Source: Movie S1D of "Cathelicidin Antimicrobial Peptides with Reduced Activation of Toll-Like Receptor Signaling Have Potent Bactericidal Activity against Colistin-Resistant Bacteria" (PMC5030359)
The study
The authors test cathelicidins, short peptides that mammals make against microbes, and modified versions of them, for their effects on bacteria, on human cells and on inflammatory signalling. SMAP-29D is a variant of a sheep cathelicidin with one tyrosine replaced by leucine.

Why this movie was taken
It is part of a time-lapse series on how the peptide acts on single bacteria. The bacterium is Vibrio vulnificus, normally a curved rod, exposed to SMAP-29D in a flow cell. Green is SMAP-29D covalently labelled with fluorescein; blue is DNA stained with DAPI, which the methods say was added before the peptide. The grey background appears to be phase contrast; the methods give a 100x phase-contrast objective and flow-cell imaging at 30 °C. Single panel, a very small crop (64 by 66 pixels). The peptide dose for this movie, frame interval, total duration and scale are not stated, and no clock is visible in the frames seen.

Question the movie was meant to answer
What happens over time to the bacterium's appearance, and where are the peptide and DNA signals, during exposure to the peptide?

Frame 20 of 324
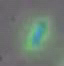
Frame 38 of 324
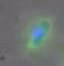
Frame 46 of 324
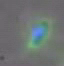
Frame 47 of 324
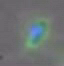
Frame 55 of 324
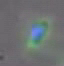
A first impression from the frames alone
The nucleoid is abruptly displaced sideways out of the rod's core, without general lysis. Seen: through frame 28 DAPI marks an elongated streak along the axis. From frame 29 (notes) it is a rounder patch shifted toward one flank, while the rod and dark speck stay put and the peptide-bright rim on that flank opens. It never springs back. Known: a related cathelicidin drives DNA and cytoplasm into blebs in Vibrio cholerae [PMC6737244]. Inference: turgor expels the nucleoid through a local wall defect. A mid-cell site would fit a zone of wall renewal or a division site. This points to focal mechanical failure, not uniform membrane dissolution. The real duration of the step is unknown because the frame interval is not stated and the early image is held.

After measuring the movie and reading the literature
Peptide-treated bacterium's DNA slides out sideways
In the one bacterium filmed with a DNA dye during exposure to an antimicrobial peptide, the DNA signal changes from a streak along the cell to a round patch and then moves steadily off to one side while the cell body stays dark; the paper already reports this displacement.

The claim rests on one cell: no other movie opened showed usable DNA signal, and the tests of mechanism (membrane dye, labelled wall, division marker, osmotic support) cannot be run on these files.

A bacterium's DNA normally lies along the core of the rod. In this Vibrio vulnificus cell exposed to SMAP-29D, the DAPI signal is a streak in frames 20-28 (elongation 2.3-2.7). At frame 29 it becomes rounder (1.5) and its centre moves from 0.5 to 2.0 px off the rod. Five colour measures agree. Against a dark speck used as landmark, blue moves 1.6 px and the rod not at all at that step.

The first reader's title overstates the step. It is about a quarter of the final 6.4 px. The DNA then drifts outward until about frame 120 (Spearman 0.97) and sits largely beside the rod only late. Even the sharpness is uncertain in real time: frames are held, content refreshes mostly every third frame, and the patch has compression-block edges.

A registration slip would not change the patch's shape, and green stays with the rod while blue leaves. Fading peptide signal does not explain it: an earlier, larger fall in green left blue centred, and digital dimming shifted blue by under 0.3 px. An opening peptide rim is not established because green fades everywhere. The rod's area and darkness hold, so phase density is not lost; membrane integrity is untested.

The best explanation is passage of DNA into a side lesion. In Movie S1C, 1 of 8 segmented treated cells forms a mid-cell side bulge by about frame 11; 7 do not, so bulging is not shown to be general there. No side bulge was seen by eye in untreated cells, and ampicillin balloons whole cells. Fig. 4E shows DAPI in side bulges of two cells, but with most DAPI still in the rod at 5 min, which differs from the near-complete exit here.

The source paper reports the finding: it cites this movie for displacement of all DNA and contents into lesions, proposes local peptidoglycan failure and leaves turgor open. The 2019 V. cholerae paper, PMC6737244, already ties blebs to active wall turnover. Focal failure is thus a published idea, not tested by this movie. What remains is a two-phase course with a rod that stays dark, contrasting with the sudden >90% contrast loss reported there. From one compressed cell, that is a minor lead.

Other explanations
1. Channel misregistration or focus jump (about 0.07). For: stage jitter and a 1.5 px luma shift at frame 29. Against: a rigid shift does not turn a streak round; green stays 0.4-1.3 px from the rod while blue goes to 6 px. Blue-channel registration alone was not testable: no blue fiducial.
2. Unmasking as green fades (about 0.03). For: green falls 17% at frame 29. Against: a 23% fall at frame 20 leaves offset 0.8 px; dimming frame 28's green by up to 60%, with 0-40% leak, gives only 0.48-0.74 px.
3. Compression exaggerates abruptness (0.4 for the step; not for the final offset). For: held frames, three-frame refresh, block edges. Against: five metrics agree.
4. DNA condensed in an intact tilted cell (about 0.05). For: no membrane dye; rod stays dark. Against: blue ends largely beside the full-length rod.
5. Uniform dissolution: disfavoured by constant rod area and darkness, but these do not prove an intact membrane.

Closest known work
PMC5030359 (source; passages opened): same movie, same event, same local wall-failure idea. Left over: only the measured two-phase course.
PMC6737244 (passages opened), nearest other paper: B22 on V. cholerae; blebs arise at zones of active peptidoglycan turnover and contain DAPI-DNA and tdTomato, leaving an empty sacculus. It already states the wall-renewal proposal. Differs: peptide, species, and a sudden >90% contrast loss with an abrupt DNA burst outside the cell, whereas here the rod stays dark and most DNA movement is gradual.
PMC6338858 (not opened; abstract opening): LL-37 rigidifies E. coli DNA; differs in outcome.

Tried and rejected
Whole-field frame differences suggested many abrupt events; they mostly track jitter and three-frame refresh. Green unmasking was simulated and rejected. A 30%-of-maximum Cb mask gives a spurious -4.7 px jump at frame 6 and was not relied on. The upper speck was tried as landmark and is too faint from frame 38. First S1C crops missed the cells and were redone. Solidity as a bulge measure fails in dividing S1A cells. Four searches found nothing closer than PMC6737244.

